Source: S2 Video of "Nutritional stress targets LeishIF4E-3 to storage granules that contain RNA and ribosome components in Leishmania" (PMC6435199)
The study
The authors deprive cultured promastigotes (the flagellated, extracellular form that lives in the sandfly gut) of Leishmania amazonensis of all nutrients, or of purines, amino acids or glucose separately, and examine translation, a cap-binding protein called LeishIF4E-3, and cell growth, viability, shape and motility.

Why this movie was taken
It is the total-starvation condition in a set of five motility movies, the others being non-starved cells and cells lacking purines, amino acids or glucose. Mid-log wild-type parasites (4–6 x 10^6 cells/ml) were moved to nutrient-free buffer (PBS) for 24 h at 25°C and then filmed. Single panel, greyscale phase contrast, 40x objective on an inverted microscope with a monochrome camera; no fluorescent marker. 76 frames, 688 by 544 pixels. The frame interval and the length in real time are not given, and there is no clock or scale bar in the frames.

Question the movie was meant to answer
What is the motility of the promastigotes after 24 h without any nutrients?

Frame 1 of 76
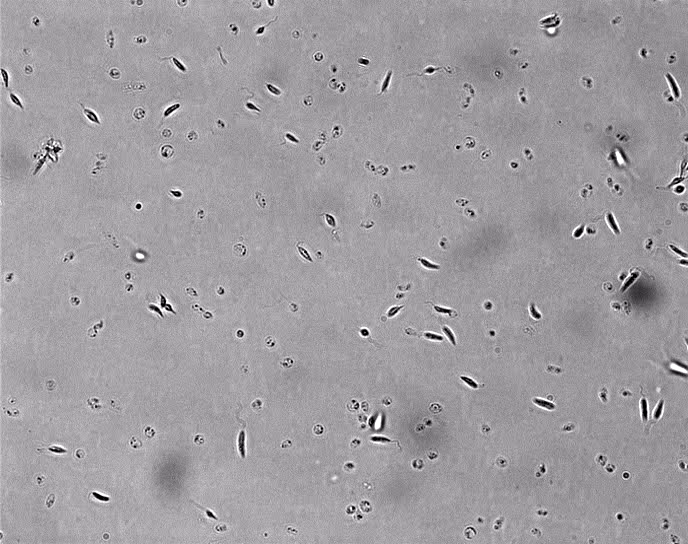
Leishmania promastigotes swim with a single flagellum that emerges from a pocket at the anterior end, while a corset of microtubules beneath the membrane holds the body in a spindle shape. In trypanosomatids generally, dynein-driven waves running from flagellar tip to base pull the cell forward flagellum first, and base-to-tip beats help it reorient. The ATP normally comes from catabolism of glucose and amino acids such as proline, much of it through the single mitochondrion. After 24 h in PBS, any beating must run on internal stores, probably mannogen, lipid and recycled protein, so the movie asks whether these cells can still power the axoneme.

The population is already divided. A minority remain slender and phase-dark, several with a visible flagellum, so they have kept their dense cytoplasm and cytoskeletal shape. Others are shorter, plumper or teardrop-shaped, which may reflect shrinkage or partial loss of that architecture. Many more bodies are small, round and pale with a few dark granules; these are probably dying cells or remnants that have lost cytoplasm, though phase contrast alone cannot establish death. A few promastigotes sit in clumps, which could be adhesion between living cells or sticking of damaged ones. Intact shape and a flagellum do not prove swimming, so motility must be judged from the following frames.

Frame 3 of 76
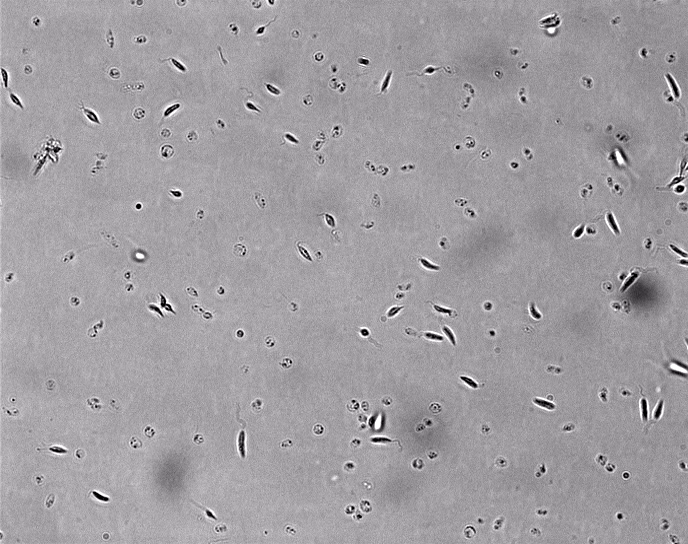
No promastigote swims over these two frame steps. The dark, slender cells keep the same position and heading, including those with long free flagella, and the clumped cells stay together. A sustained wave from tip to base would pull a cell flagellum first, and no cell does this. The flagella differ little in shape, no more than slight sway or a change of focus could explain. This fits axonemal dynein running short of ATP, but cells resting on or stuck to the glass would look the same, and with the frame interval unknown the span may simply be too short to show slow swimming.

The small pale bodies shift slightly while the dark cells stay put, which is probably Brownian jostling or weak flow past anchored cells rather than propulsion. At least one pale body trails a thin, flagellum-like filament, so some of these are probably whole promastigotes that rounded up rather than fragments.

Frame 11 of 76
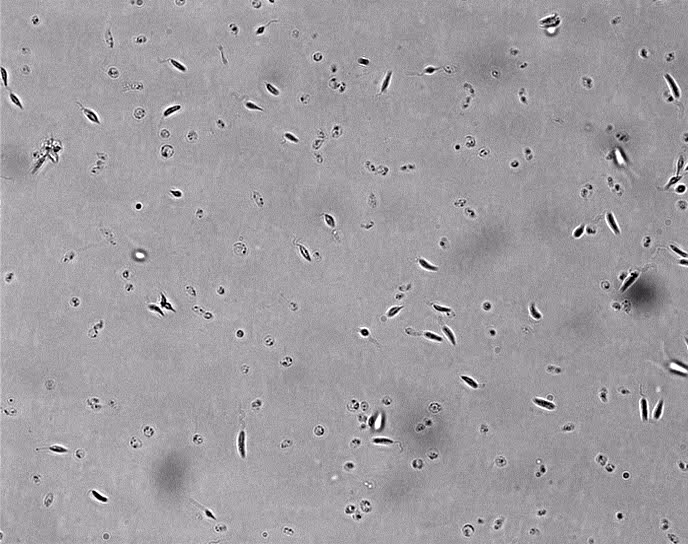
Still no promastigote swims away, so loss of forward propulsion now holds over ten frame steps. Nearly all the slender, dark cells keep their place and heading, and their bodies stay intact.

Immobility is not quite complete. One elongated cell in the upper part of the population turns slightly about a fixed point, and cells in two clumps, the triplet and the group at the edge of the field, shift their angles a little. Some flagella are also bent differently or pass out of focus. Feeble, uncoordinated axonemal beating on scarce ATP could probably do this, pivoting cells tethered to glass or to each other, but thermal motion or flow could do the same, since no travelling wave can be followed.

Many small pale bodies creep the same way by a fraction of their diameter, which favours weak flow over Brownian jostling for that shared part of their movement. The stationary dark cells are therefore probably attached or settled, so energy failure and adhesion remain hard to separate.

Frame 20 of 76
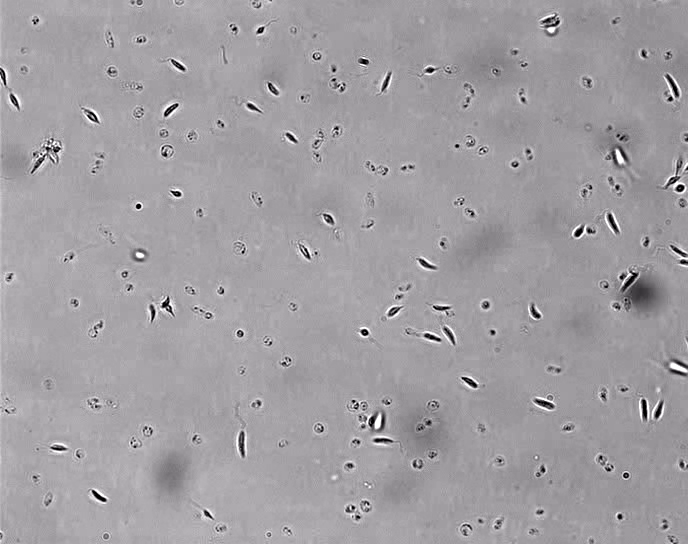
Starved promastigotes still generate no net propulsion: no cell has swum off, and nearly all the slender, dark ones remain where they were.

The clearest activity is turning in place. One member of the triplet swings clockwise by roughly 60 degrees, mostly mid-interval, then slows. The swing opens a gap beside its two partners, so these cells were probably lying together or only loosely stuck. Elsewhere, a dark curved cell turns more slowly in the opposite sense, and another tilts a little. Such different rotations are hard to explain by uniform flow, though local shear or rotational diffusion remains possible. Weak, asymmetric flagellar beating could supply the torque, leaving a few cells with enough ATP to pivot but not travel.

A long flagellum on an otherwise stationary cell changes from nearly straight to curved. That shows its axoneme can still bend, but not whether dynein or the fluid bent it, because no propagating wave can be followed.

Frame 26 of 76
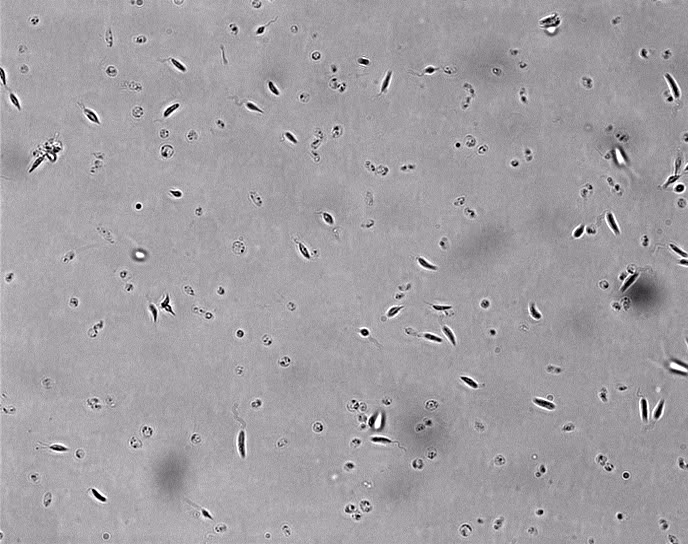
The starved promastigotes remain stalled: none swims off, and the slender, dark cells hold position and keep their shape. The triplet member that swung away does not turn further but drifts back by roughly 15 degrees, still beside its partners. A sustained active stroke in one direction would not do this. A loosely held cell jostled by thermal motion or weak currents would, and so might a feeble, changing flagellar beat.

The clump with granular bodies also changes. A compact body that lay side-on against the elongated cell becomes shorter and rounder at the end of the interval, probably because it begins to tip end-on.

Several flagella look clearer in the last frame because image detail sharpens there, so this is not evidence of renewed beating. The long flagellum of one stationary cell does keep a curved shape, but its body is not displaced. Flagella thus persist on cells that do not travel, which points to loss of power, coordination or freedom to move rather than loss of the organelle.

Pale bodies continue their slight shared drift past the fixed dark cells, consistent with weak flow.

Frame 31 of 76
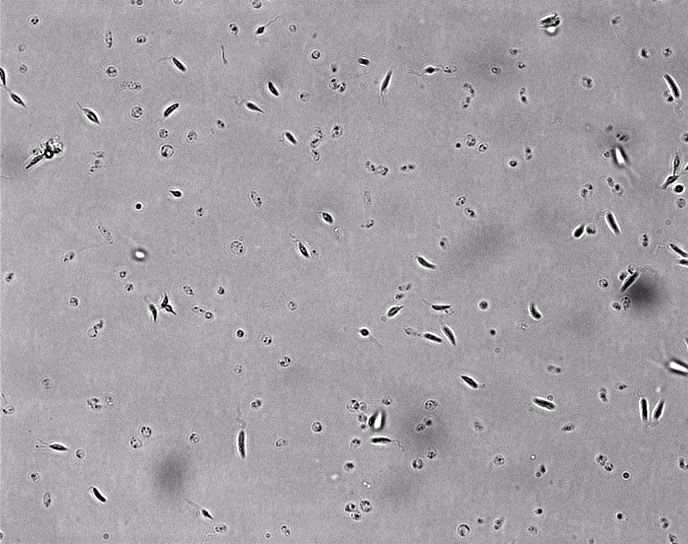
The starved promastigotes still make no headway. Nearly all the slender, dark cells keep their place and shape through these five frames, so there is still no sign of the sustained tip-to-base beat that would pull them forward.

What activity remains is pivoting, clearest at one edge of the field. The elongated member of the granular clump swings about 10 degrees to a shallower angle while its inner end stays with the clump. The compact body beside it completes its change from oval to round with a bright centre, as expected of a promastigote tipping until it is seen end-on. A spindle cell nearby turns about 18 degrees to a shallower angle, undoing the slight steepening it had made earlier. Tethered cells whose flagella beat weakly could move like this, but slow currents or thermal motion acting on their free ends could do the same. The triplet member wavers a few degrees and returns, so its large swing has not resumed.

The long flagellum on one firmly held, stationary cell bends more sharply near its base while its outer part swings more in line with the body. Its axoneme remains flexible, but this slow change of shape shows no propagating wave and could be passive, especially as the pale bodies continue their slight shared drift.

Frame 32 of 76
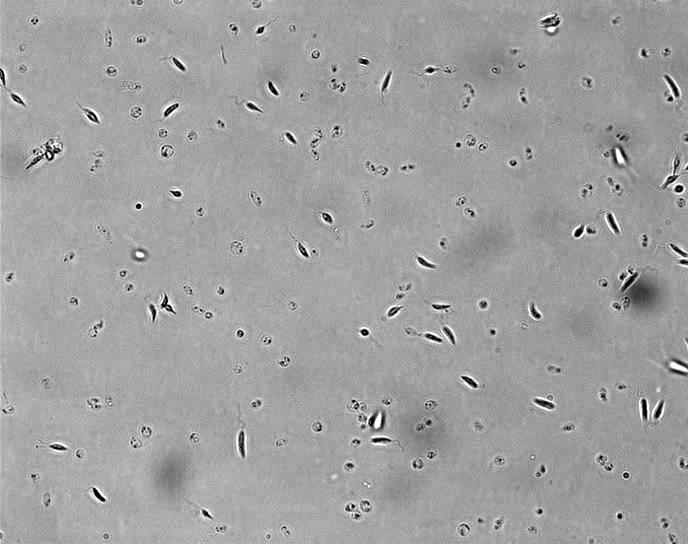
The starved promastigotes remain stalled: over this single frame step no cell travels, the slender, dark bodies keep their place and heading, and the triplet keeps its arrangement apart from a few degrees of tilt. The slow pivot of the elongated cell in the granular clump adds nothing measurable here.

The one clear local change is in that clump, where the compact, dark-rimmed body at the elongated cell's inner end goes from nearly round back toward oval while staying attached. Having just rounded up, it has now reversed, which suits a cell wobbling about its attachment between end-on and side-on views, moved by a weakly beating flagellum in the clump or by thermal motion; a slight focus shift would look similar. A true change of cell shape is less likely in one step, because the subpellicular microtubules normally resist rapid remodelling. Its neighbours barely move, so any force is small and local, and the apparent fading of some thin flagella comes with a general loss of fine image detail, so it does not report beating.

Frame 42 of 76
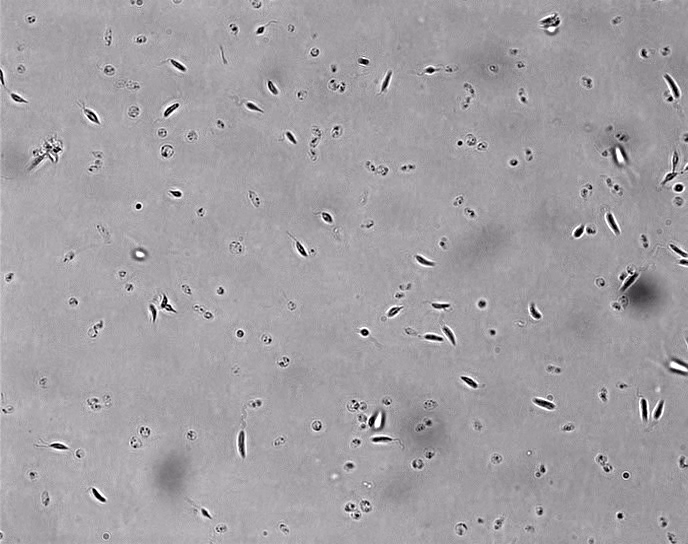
The starved promastigotes still do not propel themselves: over ten frame steps the slender, dark cells show no self-driven travel, and the triplet keeps its arrangement.

Slow reorientation continues in a few cells. In the granular clump, the body that had tipped end-on returns gradually to a narrow oval still joined to its neighbours, much as it lay before it rounded up, which supports the reading of a cell tipping out and back. The rest of the clump also loses contrast and looks more granular, so it may partly be tilting or leaving focus together. The nearby spindle cell turns about 15 degrees further to a shallower angle without advancing, then stops and just begins to turn back. It had been steepening early in the movie, so its turning wanders rather than following one steady direction. Loosely tethered bodies moved by thermal rotation and weak currents would behave this way, at least as well as cells with feeble flagella.

Many pale bodies creep a fraction of a diameter further in their shared direction. They are probably carried passively, while many dark cells do not shift or turn at all and must be attached, so their stillness cannot be put down to ATP shortage alone.

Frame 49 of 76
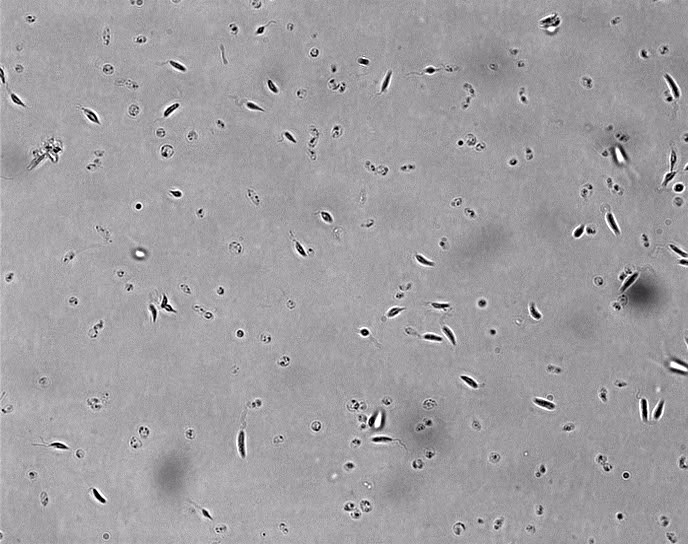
The starved promastigotes still gain no ground: across seven frame steps nearly all the slender, dark cells, including the triplet, keep their positions and shape.

The informative change is a reversal. The spindle cell near the granular clump, which had been turning to a shallower angle, now swings back by about 14 degrees while its body stays nearly in place. Steady flow alone would not turn it both ways. Rocking about a fixed point could come from feeble flagellar beating on scarce ATP in a tethered cell, but thermal motion or a changing local current could also reverse it.

Some flagella on stationary cells lie differently, and one beside a phase-bright body extends farther from its cell than before. These axonemes remain flexible, but no travelling wave can be followed and no thrust results. Pale bodies keep creeping in their shared direction, so the background flow has not reversed with the spindle cell.

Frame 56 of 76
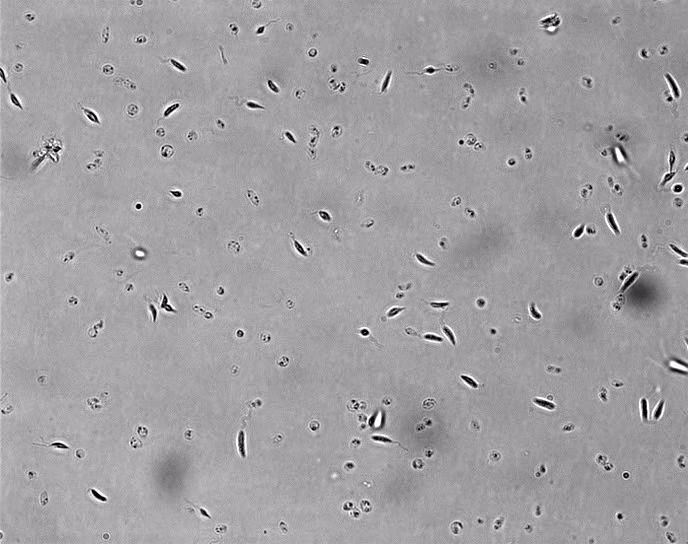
Starved promastigotes still make no headway: the slender, dark cells stay in place apart from minor shifts, and the triplet keeps its arrangement.

The spindle cell near the granular clump continues its reversed swing, becoming about 13 degrees steeper while its body barely travels. Its heading has now wandered steeper, shallower and steeper again, each leg lasting some twenty frames and irregular in size. That is far slower and less regular than the wave of a swimming flagellum should make it, so loose tethering with thermal rotation or changing local currents fits best, although a very feeble beat remains possible.

A slender cell beside a cluster of pale bodies, lower in the population, offers a better hint of axonemal activity. Its body tilts slightly toward the flagellar side, and its wavy flagellum straightens. An active bend relaxing could produce both, but so could passive reorientation, since no wave can be followed along it. Many pale bodies still creep in their shared direction, so weak flow persists.

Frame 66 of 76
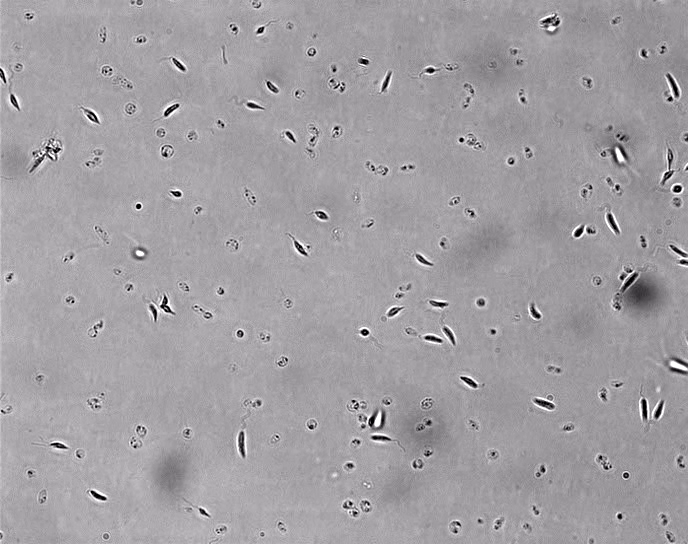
The starved promastigotes still show no self-driven travel. One teardrop cell in the middle of the population shifts about a fifth of its length with the flagellum leading, continuing a slow creep that goes back to the first third of the movie. Pale bodies cover a similar distance in the same direction, so it was probably carried rather than swimming. Not every dark cell is therefore attached. For the loose ones, adhesion is a weaker explanation for the lack of swimming, and too little ATP for sustained beating becomes likelier, though unproven.

The clearest flagellar movement is on one of the paired upright cells. Its flagellum had lain folded over the front of the cell and out of focus, and over several frames it comes to stand out along the cell's axis. The body neither shifts nor turns, so this is the flagellum repositioning rather than the cell tilting. A slow active bend or passive flopping could do it, but one unhurried sweep is not a beat.

The slender cell beside the pale cluster keeps its body nearly fixed while its flagellum, straighter before, bends again toward the tip, also without thrust. The spindle cell near the granular clump steepens slightly more.

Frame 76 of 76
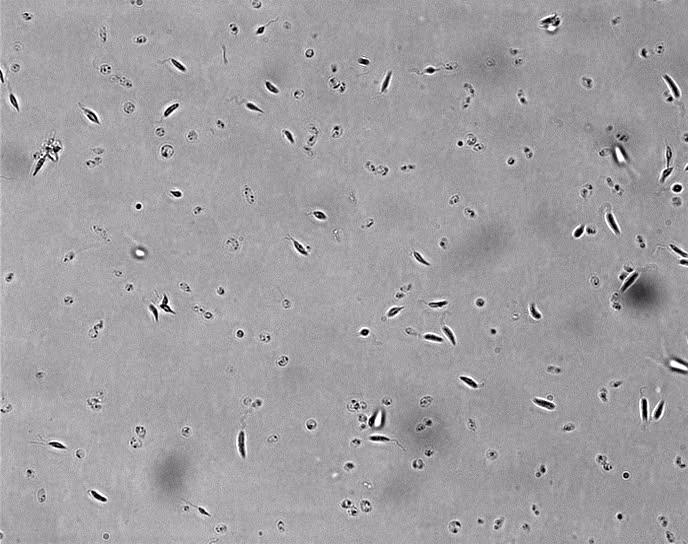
The starved promastigotes reach the end of the movie without self-driven swimming, although a few still pivot. One slender cell in the upper population tilts gradually while its flagellum shows as a wavy line, so its axoneme can hold a bend, but no wave can be followed along it. The elongated member of the granular clump swings more than 10 degrees steeper, close to where it began, so steady flow alone is a poor explanation; feeble beating, thermal motion or a changing current all remain possible. A spindle cell near mid-field shifts slightly, flagellum end first, but pale bodies creep the same way, so it was probably carried.

Across the movie, cells that kept their shape and flagellum have nevertheless lost visible propulsion. They fall into two groups. About half the dark cells never move and must be stuck to the glass, while a few loose ones drift with the pale bodies and wobble as they go. Adhesion cannot explain why the loose cells fail to swim, nor why the free flagella of stuck cells only bend slowly. After 24 h without nutrients, insufficient ATP for coordinated dynein activity is probably the main cause, but a regulated shut-down, damage or death would look alike here, and this movie measures neither ATP nor viability.

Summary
Leishmania promastigotes normally swim flagellum first, driven by ATP-powered axonemal dynein, while subpellicular microtubules keep the body spindle-shaped. After 24 h in PBS, any beating must rely on internal stores.

In frame 1 the population is mixed. Slender, phase-dark cells, some with visible flagella, lie among many small, pale, granular bodies that are probably dying cells or remnants. No cell swims off in any frame. About half the dark cells and some 40% of the pale bodies do not move at all, so they are attached to the glass. Nearly half of the pale bodies, and a few loose dark cells, creep in one shared direction from the start. By frame 76 the drifting pale bodies have covered most of a body diameter, probably carried by weak flow.

Residual movement is mainly slow turning. One member of a triplet swings about 55 degrees between frames 14 and 19, then drifts partly back. In the granular clump, a compact body tips end-on by frames 28–31 and returns side-on by frame 42, while the elongated cell beside it swings about 20 degrees shallower and back. A nearby spindle cell wanders steeper until frame 19, shallower until frame 40, then steeper again. Several flagella change curvature slowly, and one on a stuck cell unfolds between frames 56 and 66, but no travelling wave can be followed.

The frame interval is unknown, so times are given only as frame numbers.

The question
After 24 h without nutrients, the promastigotes in this field show essentially no directed swimming. Comparing frames 1, 20, 32, 49 and 76 shows this best. Frames 14–19 and 26–66 show the main exceptions, which are pivots and slow flagellar bends without propulsion.

The movie answers the question mostly: the absence of visible swimming is clear, but its cause is not. In the companion movie of non-starved cells, several cells swim right across the field within the same number of frames, and flagella of attached cells change waveform in every frame. The glucose-free movie shows beating but no such long tracks in its first 76 frames. Total starvation therefore removes a motility that is obvious in controls. The frame intervals are not given, so this cannot be turned into a ratio of speeds, and very slow or rare swimming cannot be excluded. ATP shortage is probably the main cause, but regulated shut-down, damage or death could contribute; ATP and viability were not measured.

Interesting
First, the flagellum outlasts propulsion. Several stationary cells keep a long, flexible flagellum through frame 76, so the motor may be unpowered or switched off rather than dismantled. The persistence is clear; the cause is uncertain. Restoring glucose or amino acids under high-speed imaging would test fuel shortage, and adding ATP to detergent-permeabilised cells, which restarts tip-to-base beating in Leishmania donovani (PMC5110981), would test for axonemal damage.

Second, starvation seems to affect cells unequally: slender cells coexist with pale, granular bodies, at least a few of which carry a flagellum. Cells may differ in reserves or cell-cycle stage. The difference is clear, but death and its cause are guesses. Time-lapse from the start of starvation with propidium iodide and a mitochondrial potential dye would test this.

Third, stuck and drifting bodies lie side by side, and both slender cells and pale bodies occur in each group. Attachment to the glass is therefore not a property of the dying bodies alone. Several firmly stuck cells have a free, flexible flagellum, unlike the haptomonad form, which holds on by its flagellum (PMC11322530). I am confident of the two groups, but only guess that the cell body surface becomes sticky. Controlled gentle flow over coated and uncoated glass, with electron microscopy of the contacts, could decide.

